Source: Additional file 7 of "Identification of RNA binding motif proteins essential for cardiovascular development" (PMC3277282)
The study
The authors follow up Rbm24, a gene for a predicted RNA-binding protein that they had earlier found expressed in the developing mouse heart. They identify two zebrafish orthologs, rbm24a and rbm24b, lower each with antisense morpholinos (MO) injected at the 1-2 cell stage, and examine heart and blood vessel development.

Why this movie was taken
It is one of a set of live recordings of uninjected, rbm24a MO and rbm24b MO embryos at 48, 72 and 96 hours post fertilization (hpf). This one shows an rbm24b MO embryo at 72 hpf in lateral view; the text gives 8 ng of translation-blocking MO as the standard dose, but the caption does not restate it. Single panel, greyscale transmitted light, no fluorescent marker; dark patches include natural pigment. The head is at left and the trunk runs to the right. 15 frames; no clock or scale bar is printed, and frame interval and playback speed are not given.

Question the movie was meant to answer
What are the form and beating of the heart, and the state of blood flow, in an rbm24b MO embryo at 72 hpf?

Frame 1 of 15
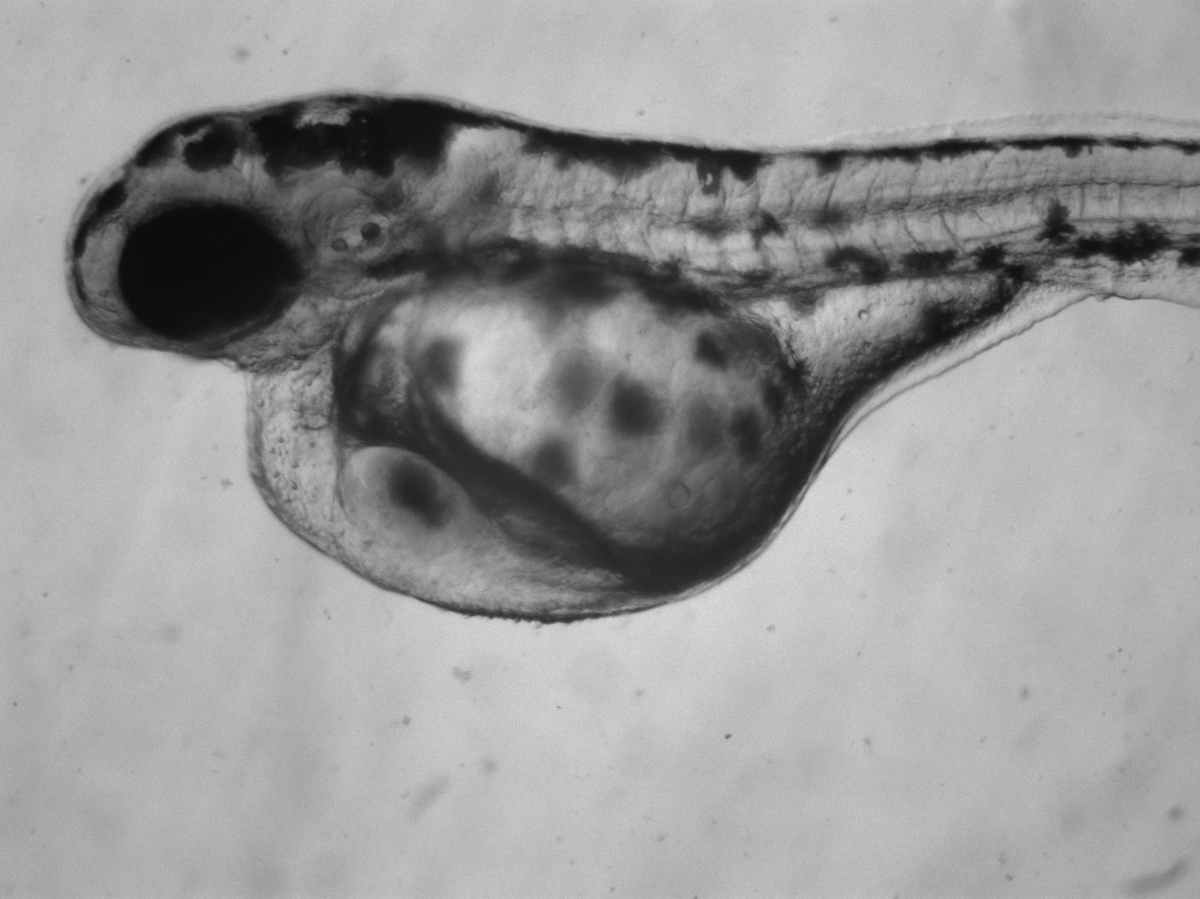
The system is the circulation of a 72 hpf zebrafish larva. Normally, blood returning across the yolk enters the atrium, passes through the atrioventricular canal into a looped ventricle and leaves beneath the jaw for the gill arches and dorsal aorta. By this age, other work shows, the chambers beat in sequence and red cells stream through the trunk vessels. Rbm24b is a predicted RNA-binding protein, and its knockdown tests whether the heart needs it to form, contract and drive flow.

This embryo has patterned its body: the eye is pigmented, the ear holds two otoliths, and segmented muscle flanks the notochord. The heart region, however, is abnormal. Fluid distends the space between head and yolk, consistent with severe pericardial oedema, which commonly follows weak pumping or leaking vessels, and the swelling extends beneath the yolk. The heart is probably the small, narrow, poorly outlined body that hangs from beneath the jaw along the front of the yolk; no clear two-chambered loop is resolved. The larger pale body with a dark core lower down is probably a lobe of yolk under a pigment cell. The vessels should run beneath the notochord, where pigment partly hides them. One still cannot show beating or flow, nor separate a specific knockdown effect from morpholino toxicity.

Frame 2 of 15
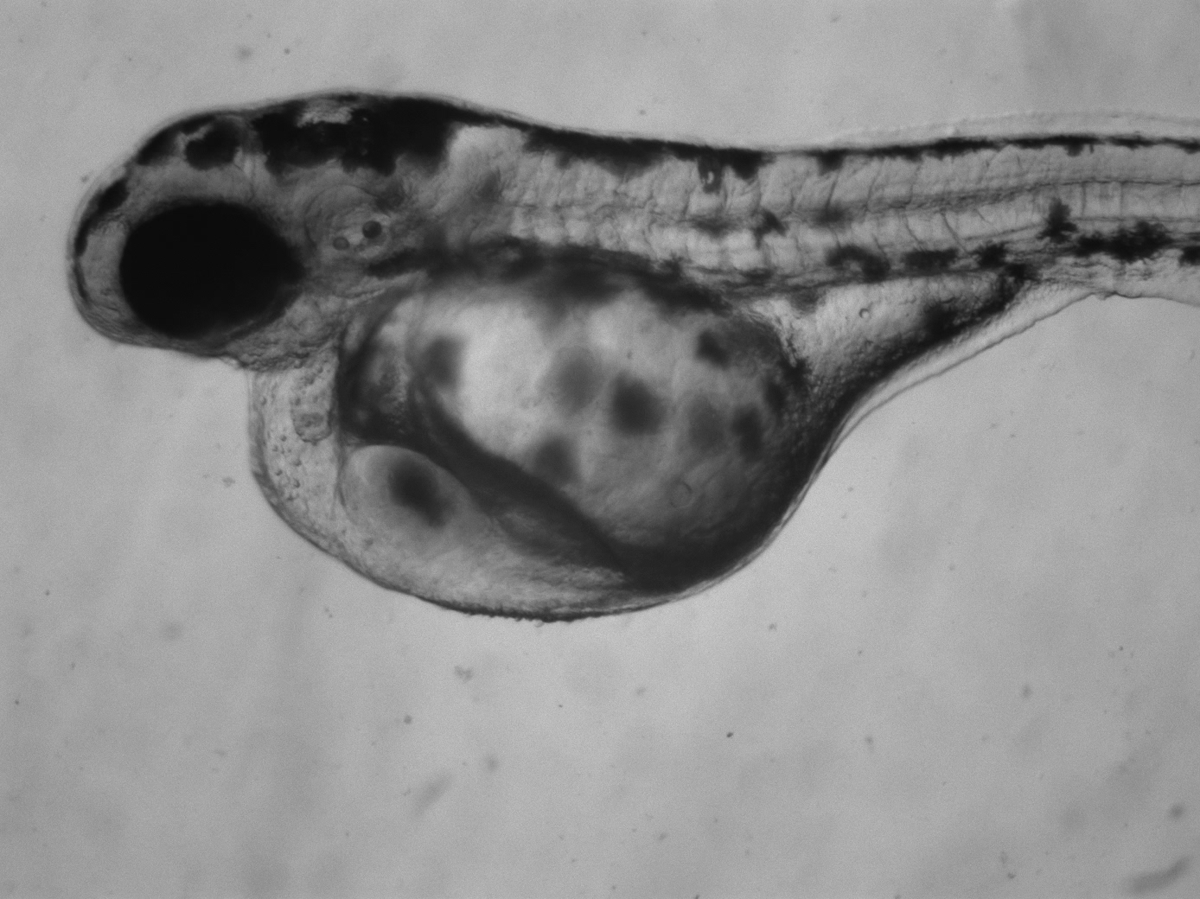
The heart is contracting: a small chamber hanging from beneath the jaw along the front of the yolk changes shape, while the neighbouring yolk and eye stay put. Its lower end, compact and poorly outlined before, now reaches further down as a rounded, thin-walled sac, which fits a chamber relaxing and refilling, although two frames cannot fix the phase or rate. The front wall of the pericardium shifts slightly toward the heart at the same time, so the motion is passed to the fluid around it.

The heart is narrow and small within a greatly enlarged pericardial space, rather than a dilated chamber. Its cardiomyocytes evidently still shorten, but this says nothing about how strongly. In other work Rbm24 is needed for sarcomere assembly and contractility (PMC5359592), so weak contraction, poor growth and poor looping all remain possible. A grey patch lies in the sac and could be wall, lining or a few cells, but there is no obvious dense mass of red cells, perhaps because little blood reaches it. Trunk flow remains unresolved.

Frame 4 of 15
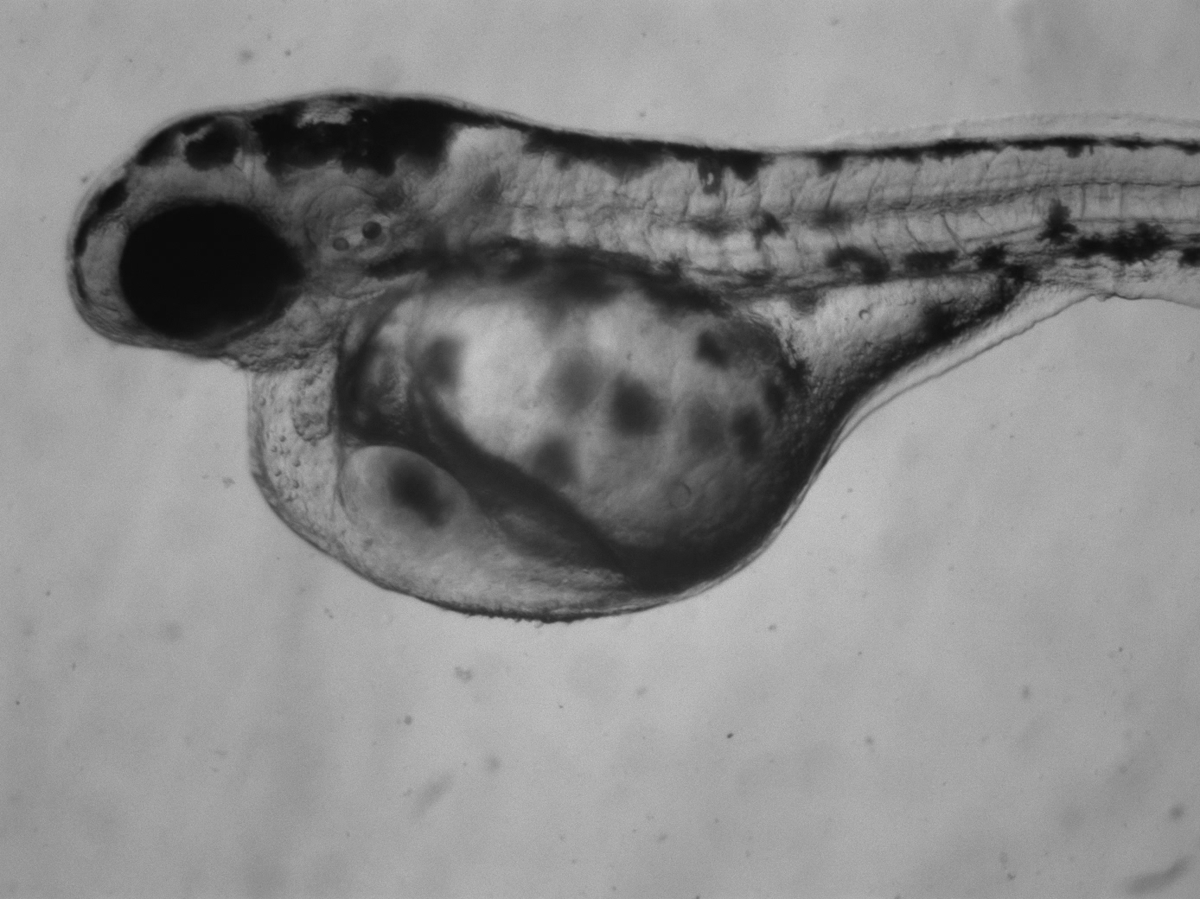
The heart is beating repeatedly: its free lower end pulls up and becomes compact and blurred, then extends again into a rounded, thin-walled sac. By the current frame it has regained nearly its earlier length. This return supports contraction followed by relaxation rather than drift, because the yolk and eye stay still. The frame interval is unknown, so this may be one beat or samples from several, and it gives no rate.

The excursion is small, about a third of the sac's width, and I see only one clearly moving chamber, so neither its identity nor an atrium-to-ventricle sequence can be read. Stroke volume is probably low, which would fit the oedema, though a small, stretched heart could equally result from the fluid around it.

A grey patch is visible inside the extended sac, but no dense bolus of red cells enters or leaves. The small round bodies near the front pericardial wall keep their arrangement and shift only very slightly with that wall, so they are probably cells of the wall or overlying skin rather than circulating blood. No moving cells are resolved in the trunk, but pigment and focus could hide them.

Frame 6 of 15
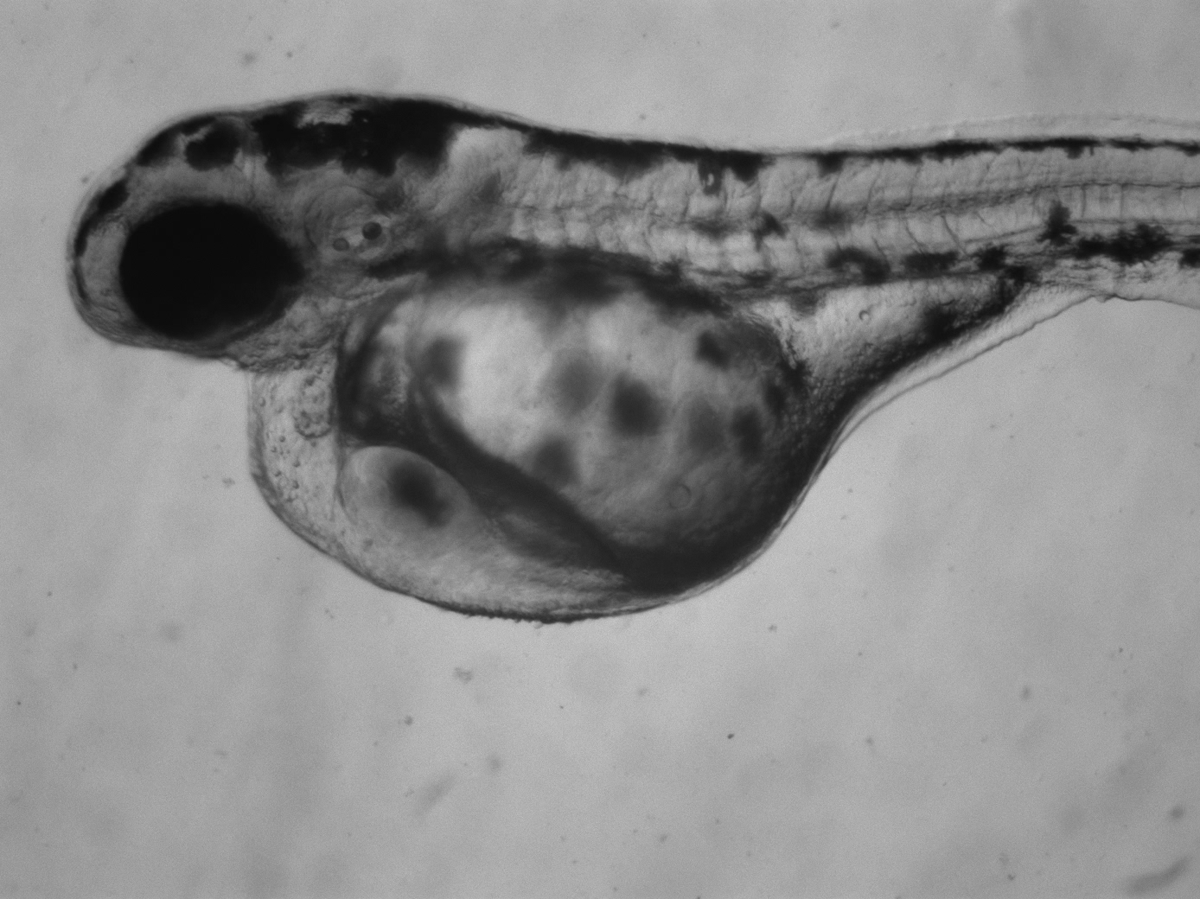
The heart goes through another partial shortening and extension: its lower end draws up a little and spreads into a short, broad sac with a clear lower edge, then lengthens and narrows again, though not quite to its previous length. It is neither as compact nor as blurred as in the earlier contracted views, so the frames have probably caught a different moment of the beat. Shorter and longer states have alternated since the start of the movie, so the pacemaker is probably firing rhythmically and the cardiomyocytes recover between beats. The rate is still unknown, because sampling could skip whole beats.

In the current frame, a second rounded outline shows just above the sac, with a slight narrowing between them. This could be the junction between two chambers in a poorly looped heart, or simply a fold in one collapsed wall; I cannot see the two parts contract in turn.

No dense red-cell mass fills either part, and the pericardium stays just as swollen. The heart therefore seems to move little blood despite beating, although clear plasma would be invisible here. No red-cell movement is resolved in the trunk.

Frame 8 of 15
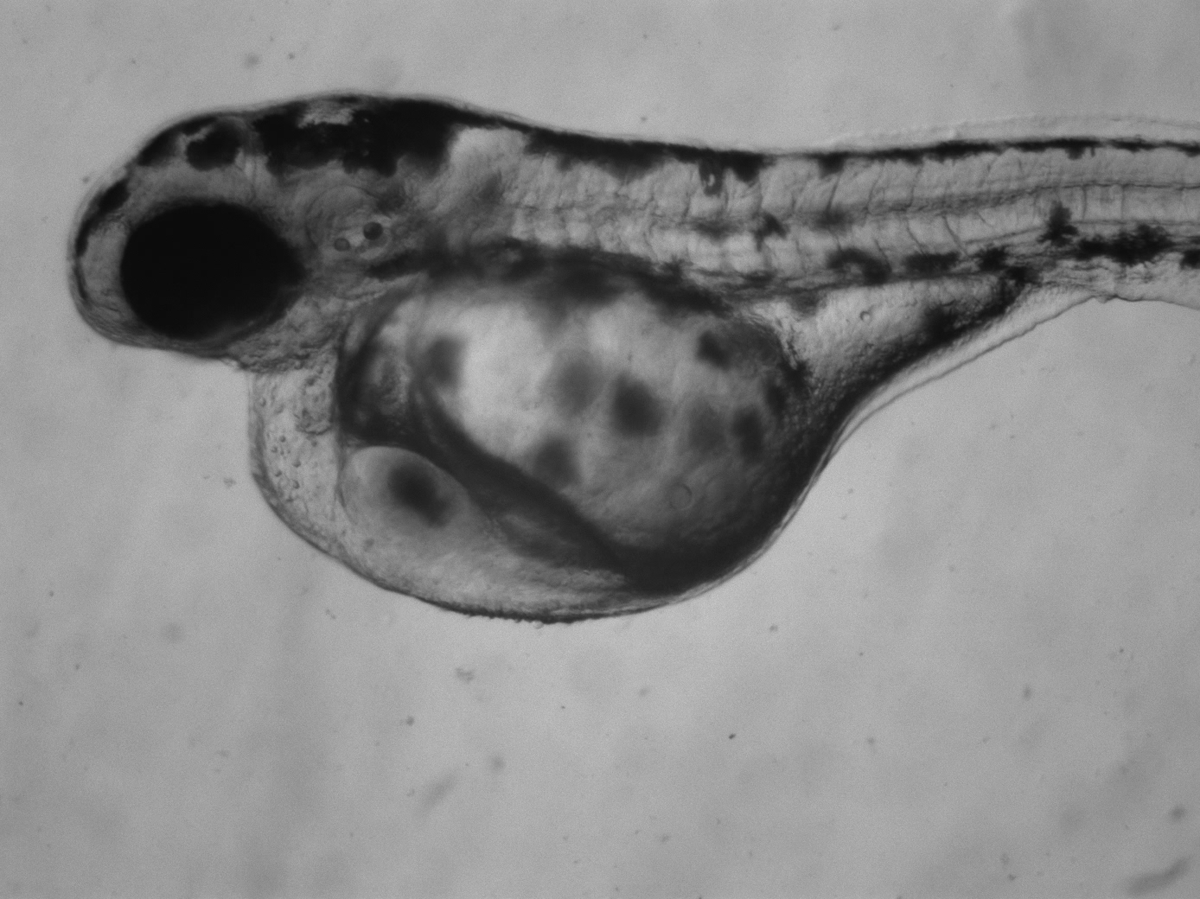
The heart keeps beating, and now it changes mainly in shape and position rather than length. The lower sac first becomes a broad oval with a crisp wall and swings away from the yolk, while the rounded outline above it fades; then the lower end turns narrow and blurred against the yolk and the upper outline returns. The two parts thus look prominent in opposite states, which gives slight support to two connected segments that empty and fill at different times. A single tube twisting or swinging through focus as it contracts could look the same, so atrium-to-ventricle conduction remains unproven.

While the sac is broad, a thin line along the front of the yolk below it stands away from the yolk, and it lies flat again when the sac narrows. It may be a membrane or a stretched inflow segment.

The cardiomyocytes shorten enough to reshape the chamber, yet the heart stays small and no dense bolus of red cells crosses it. The small round bodies in front of the heart shift slightly with the pericardial wall and return, so they belong to the wall. The oedema does not lessen, weak output remains likely, and no cells are seen streaming beneath the notochord.

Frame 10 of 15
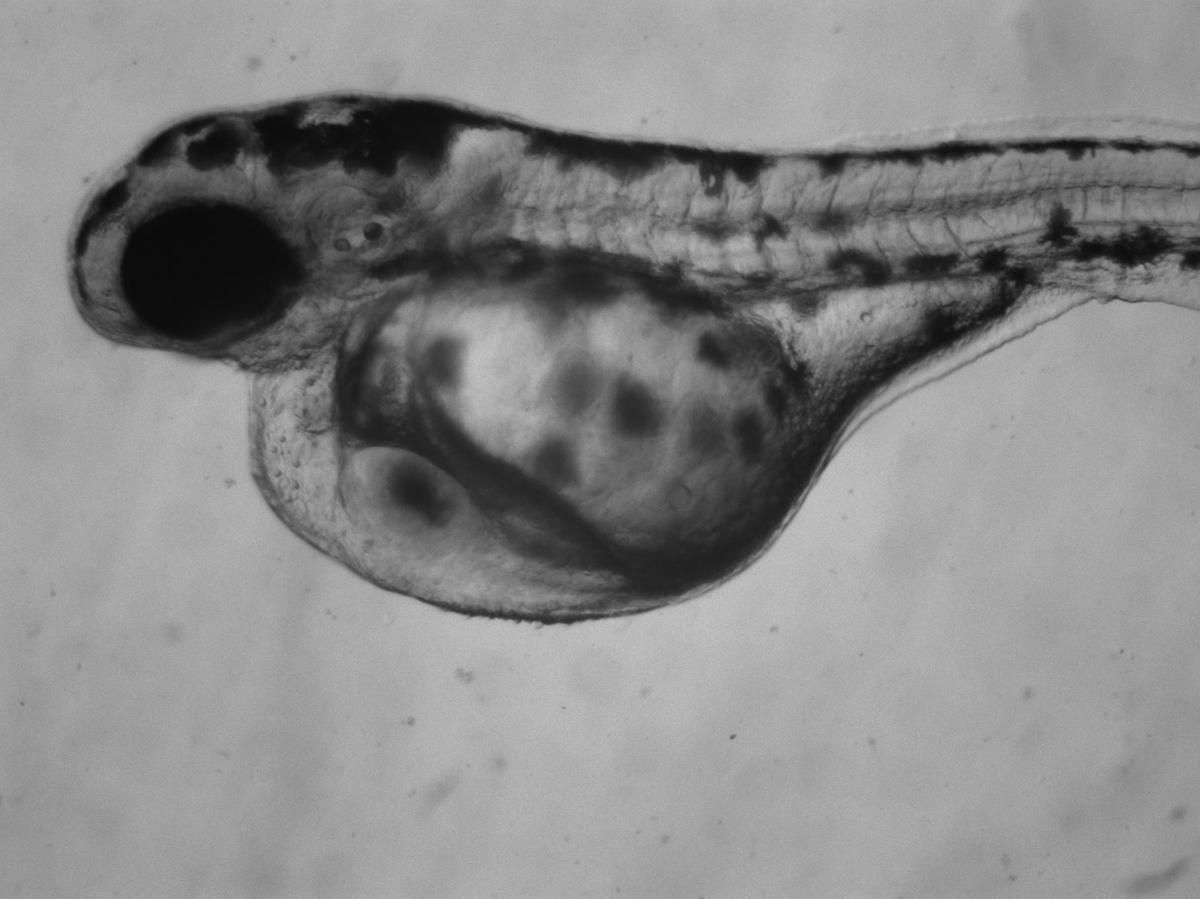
The heart completes at least one more extension and contraction: its lower end goes from the narrow, blurred state to a broad, crisp-walled sac held away from the yolk, then pulls back into a short, indistinct mass. The rounded outline above the sac fades while the sac is extended and returns when it shortens, repeating the opposite behaviour of the two parts. The current contracted form closely matches the previous frame, so the cardiomyocytes seem to return to the same two states without obvious fading or arrest, though skipped beats could lie between.

While the sac is extended, the front wall of the pericardium, with the cells on it, is drawn toward the heart by about a tenth of the sac's width and the belly side bulges very slightly; both recover as the sac shortens. The beat therefore moves oedema fluid about inside its sac. The thin line along the front of the yolk looks wavy and stands away in the same frame and lies smooth in both contracted states. If it is a stretched inflow segment, the heart is pulled out between jaw and yolk, consistent with poor looping, but it may be only lining.

No dense red-cell bolus appears and the oedema persists, so contraction continues without visible blood transport.

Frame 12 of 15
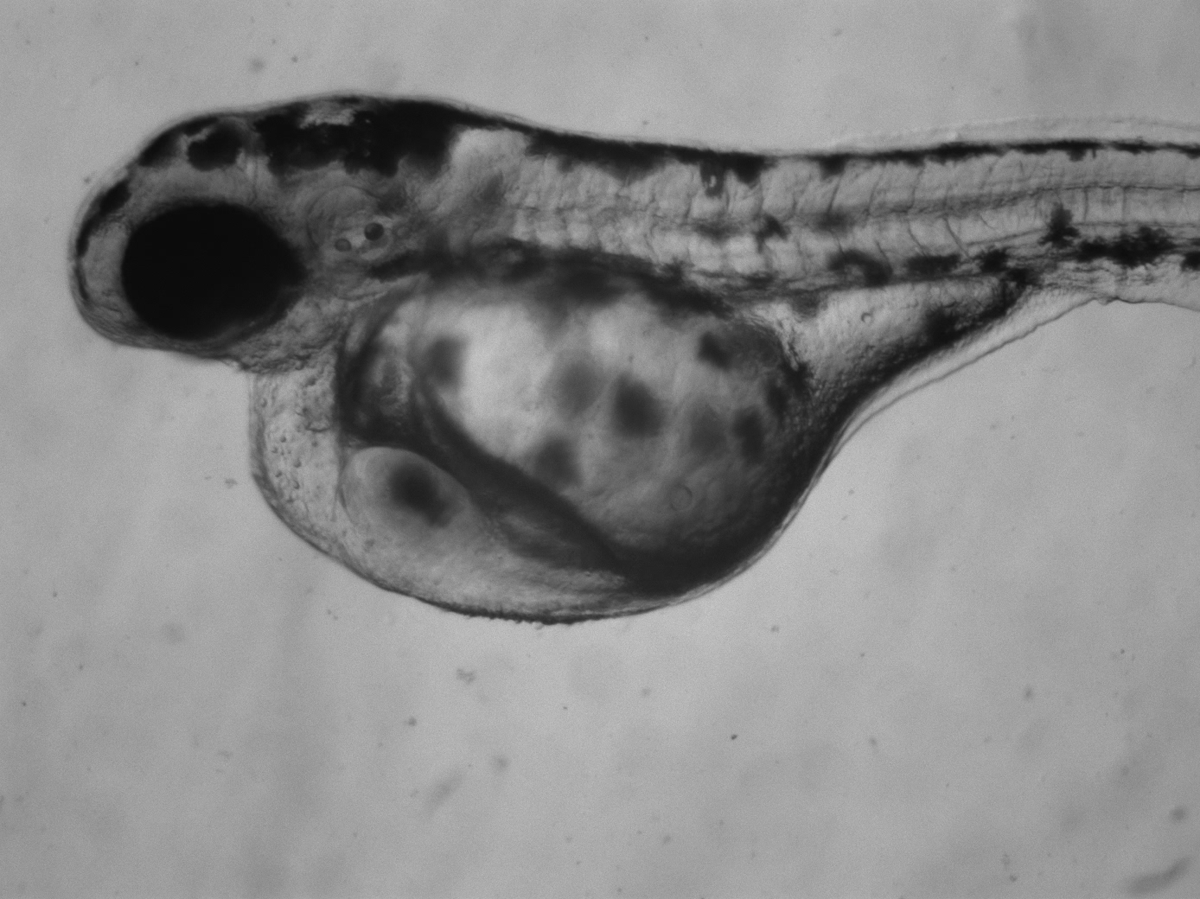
The heart extends and contracts once more: from the short, blurred state its lower end fills into a broad sac swung away from the yolk, then draws back into a compact form slightly shorter than the last. Cardiomyocytes thus still recover and shorten late in the recording, with no sign of arrest, although the unknown frame interval could hide skipped beats.

The front wall of the pericardium is again drawn inward while the sac is extended and springs back as it shortens, and the upper outline again fades and returns. The thin line along the front of the yolk bows away, opening a clear gap beside the sac, then lies smooth once the sac shortens. This repetition, with the neighbouring yolk surface steady, makes a mechanical link to the heartbeat more likely than a chance shift of focus. The line may be a stretched inflow segment or the pericardial lining tugged at each contraction; I cannot tell which, and it does not prove that a second chamber beats in turn.

No dark bolus of red cells fills or leaves the sac, and the oedema persists. Beating therefore continues without visible blood transport, and no cells are seen streaming in the trunk.

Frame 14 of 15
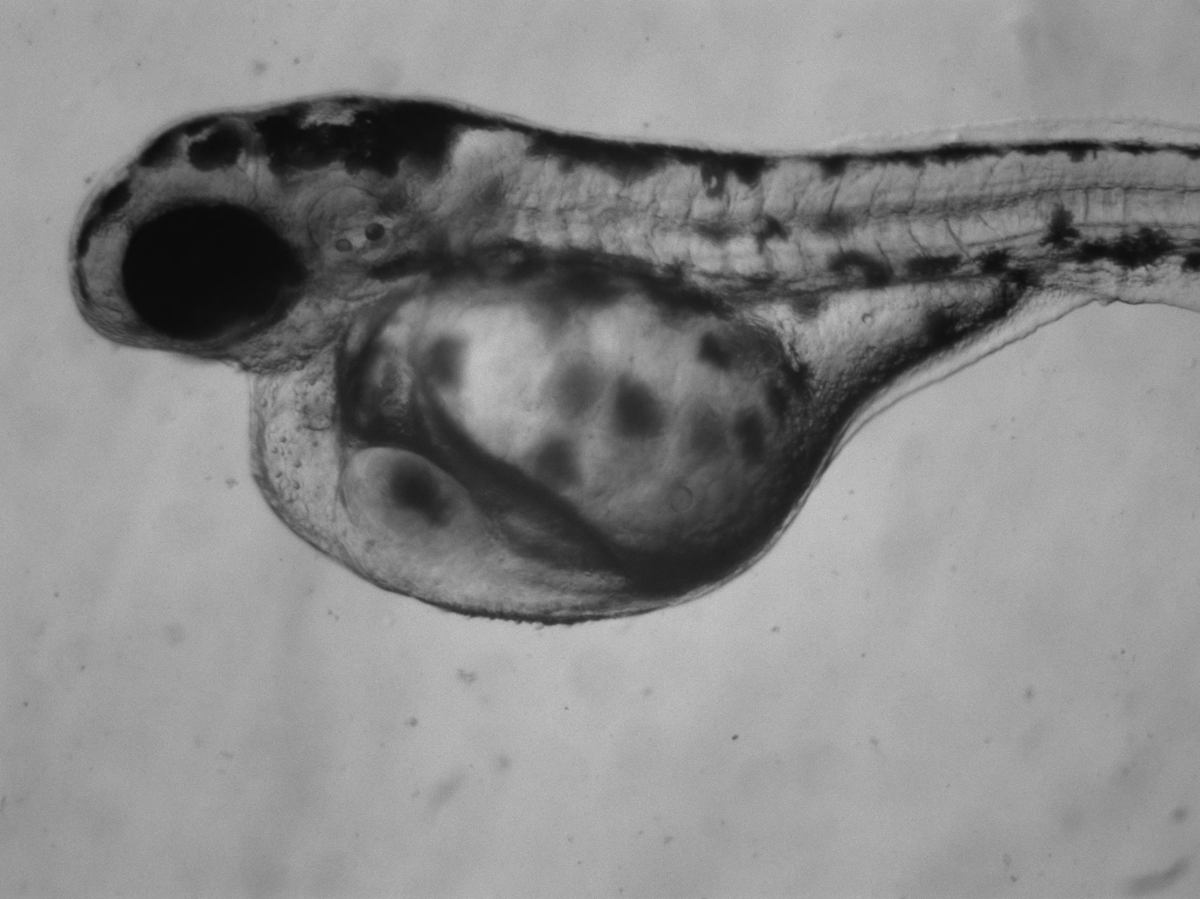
The heart fills and shortens again, so its contraction cycle persists almost to the end of the recording. From the compact state, the lower end extends into a rounded, crisp-walled sac with grainy grey contents, then narrows and blurs back to almost the same height as in the previous contracted view. The contraction is therefore no weaker than before.

The front wall of the pericardium is drawn in with the full sac and recovers as it shortens, as in the last two cycles. The line along the yolk stands away less than before although the sac is just as long. It therefore does not simply follow how full the sac is, and may slacken during only part of the beat. Its identity as inflow or lining remains open.

Excitation and contraction still work in at least part of this small, apparently stretched heart. The grainy contents could be wall, lining or a few cells, but no dense red-cell bolus appears and the pericardium stays swollen. This fits poor filling, weak forward pumping or few circulating red cells, which this view cannot separate. No moving blood is resolved in the trunk, and that does not prove flow is absent.

